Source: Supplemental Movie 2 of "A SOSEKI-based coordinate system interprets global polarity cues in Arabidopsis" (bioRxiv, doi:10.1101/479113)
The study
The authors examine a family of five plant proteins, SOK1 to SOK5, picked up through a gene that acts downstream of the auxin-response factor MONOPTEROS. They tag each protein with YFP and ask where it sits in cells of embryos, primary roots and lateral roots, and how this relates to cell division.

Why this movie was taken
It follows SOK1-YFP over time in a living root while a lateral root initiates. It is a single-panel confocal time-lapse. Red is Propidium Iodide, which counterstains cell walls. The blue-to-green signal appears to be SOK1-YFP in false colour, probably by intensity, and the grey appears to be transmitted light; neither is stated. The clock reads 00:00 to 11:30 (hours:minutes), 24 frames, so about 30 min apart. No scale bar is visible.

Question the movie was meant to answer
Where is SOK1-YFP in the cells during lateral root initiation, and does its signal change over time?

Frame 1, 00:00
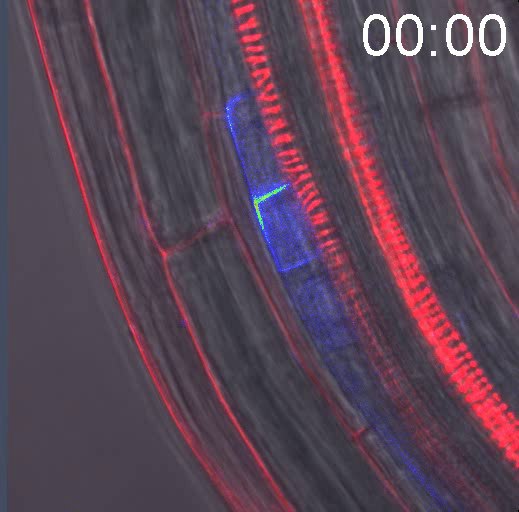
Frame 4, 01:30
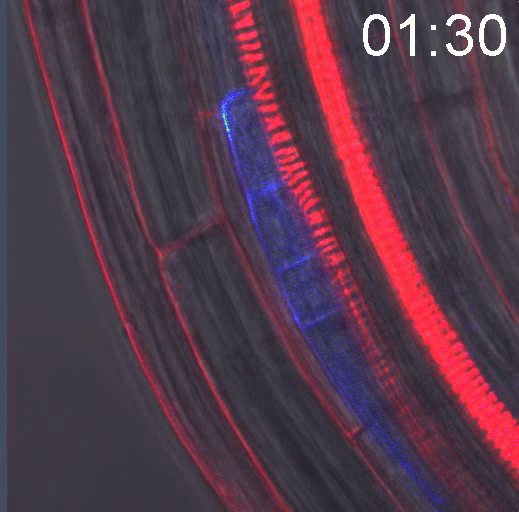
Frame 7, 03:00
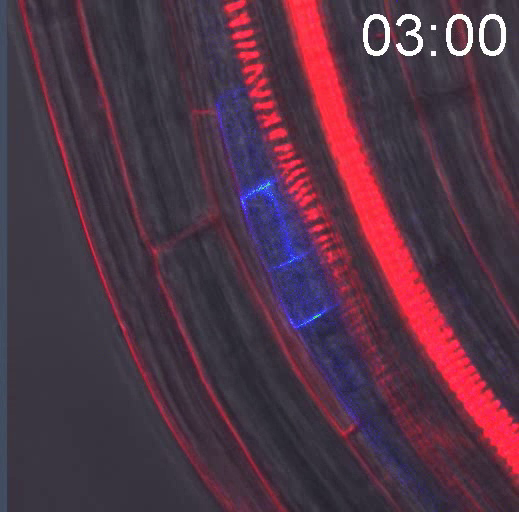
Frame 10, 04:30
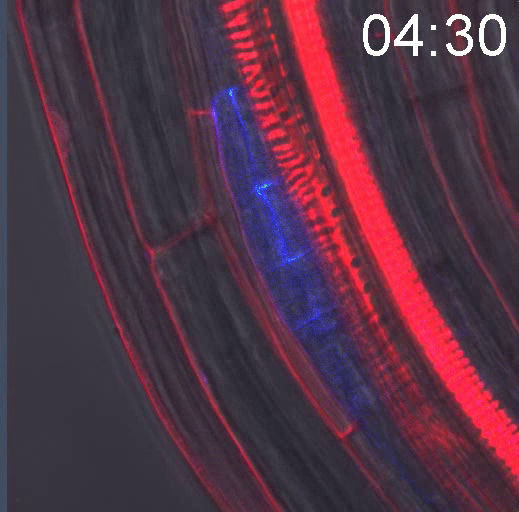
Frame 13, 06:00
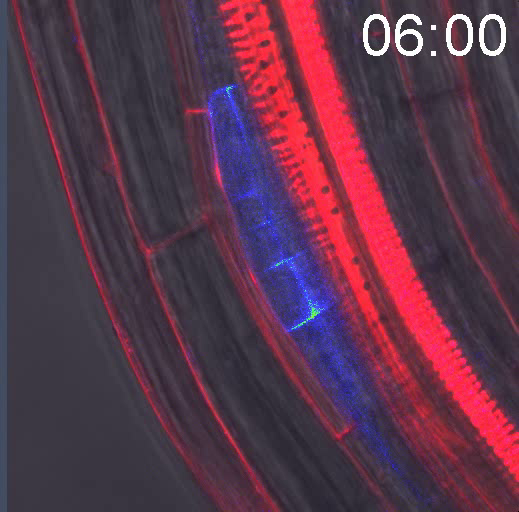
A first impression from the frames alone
SOK1 polarity looks mirror-symmetric, pointing away from a plane near the middle of the primordium. The upper cell and the first cell carry their main early SOK1 at their upper outer corners, while the short cell carries it at its lower end from 02:00 to 03:30 and again from 05:00. The inner daughters largely repeat this: upper corner in the upper cell, upper end wall in the first cell, lower corner in the short cell. So the cells do not all follow one root-wide shoot–root polarity; they seem to face away from a shared midplane. This would fit an organ-level axis set by the founder division or by a local signal maximum (inference). Complication: the midplane wall itself also carries strong SOK1 at 03:30, 05:00 and 06:00–07:30.

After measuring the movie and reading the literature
SOK1 briefly faces outward in young root
In one starting side root, the three cells that could be scored placed the protein SOK1 at their corners furthest from the middle wall for a few hours, but only one of them lies on the far side, the pattern did not carry over to all their inner daughters, and the source paper already pictures such a mirror arrangement in another primordium.

What cannot be settled comes first. Wall signal between two cells cannot be assigned without mosaics, the movie does not show the founder lineage, auxin was not disturbed, and no second lateral root movie exists. One test that could be run, whether inner daughters repeat the pattern, came out partly against it.

A lateral root starts when pericycle cells next to the xylem divide across the file, typically leaving two short central cells between two longer ones. The reader saw SOK1 facing away from the central wall. I straightened the file and asked on which side of each wall the signal bends onto the outer face. Outward corners appear in 3 of 4 cells; the fourth is too faint. At the upper wall the bend lies in the first cell in 10 of 10 frames from 00:00 to 04:30, and at the lower wall it lies in the short cell in 8 of 8 frames to 03:30. Within-cell scores of these two cells oppose each other in 4 of 24 frames, 02:00-03:30. So the far side of the mirror rests on one cell for a few hours. The lower-wall effect did not exceed my first, contaminated null; it did exceed the mean of plain positions chosen afterwards.

After the periclinal divisions the pattern breaks up. The short cell's inner daughter keeps its outward end in 14 of 14 frames. The upper cell's does so in 8 of 8 frames, then reverses in 8 of 8. The first cell's is brighter at the midplane end in 16 of 19, later frames mixing two cells. The midplane wall exceeds the upper wall in 10 of 13 frames.

The source paper holds most of the finding. It says localization followed the new organ axis during lateral root initiation. Extended Figure 4A shows a four-cell primordium with outward corners on both flanks and a bright central junction. Figure 2p shows this movie but is used for loss and return of signal at division. A review gives the general principle of a new axis in lateral roots. The journal version could not be opened. What remains is the timing and the inner-daughter exception, in one primordium.

I put 60% on SOK1's usual apical-outer rule being read on the new organ axis, and 25% on general end-wall labelling without such an axis. The origin of any axis is untested. One still cell with both corners marked hints that the mirror could begin two-ended; following founders from before their first division would test that.

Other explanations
1. SOK1 is high at all end walls and the newest periclinal wall, without an organ axis (0.25). For: W2 exceeds W1 in 10 of 13 frames; the first cell's inner daughter is labelled at both ends or more at the midplane end; outer feet vanish after 04:30. Against: early outer feet have opposite signs at W1 and W3.
2. Differences reflect the division cycle, since SOK1 disappears at division and returns (0.10 as sole cause). For: stated in the paper, lineages marked in Fig. 2p. Against: timing alone does not choose a corner.
3. Drift, focus, the fixed outline or display scaling (0.05). For: the frame-8 outline gives a wrong first-cell score in frames 1-4. Against: opposite corners are visible within one frame.
Across 1 and the main explanation, wall signal may belong to the neighbour; outer feet argue otherwise but do not prove it.

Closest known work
- Nearest: source preprint 10.1101/479113 (opened). Same protein and movie, the organ-axis statement, and a static mirror-arranged primordium. Left over: scoring of corners through time and the failure in the first cell's inner daughter, in one primordium.
- PMC6420093, its journal version: could not be opened, so it may describe more.
- PMC8774072, review (opened): lateral roots set up axes along their own growth direction. Same principle; no stage I cell account in the passages read.
- PMC8227676, review (opened): paired founder nuclei move to the common wall, then two small central and two large flanking cells. Same geometry; SOK1 absent from the passages read.
- PMC7318577, review (opened): SOK edges relative to main organ axes; no mirror in the passages read.
- PMC7042713 (opened): SOK DIX polymerization; no lateral-root passage returned.
- PMC13062709 (opened): no match for SOSEKI or lateral root.

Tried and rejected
- Band-averaged wall profile as a corner test: misses the upper cell's corner, which lies on the side face.
- First null windows touched a real corner. The replacement positions were chosen after seeing this, so they are weaker evidence; 162-235 were left out because they touch real corners.
- Age of W3: undecided, because of the frame 1-2 focus change.
- Lower cell: too faint to assign.
- My earlier wording that the upper cell's inner daughter simply keeps its upper end was too broad; it reverses after 08:00.
- Eight searches found no separate stage I SOK1 study.

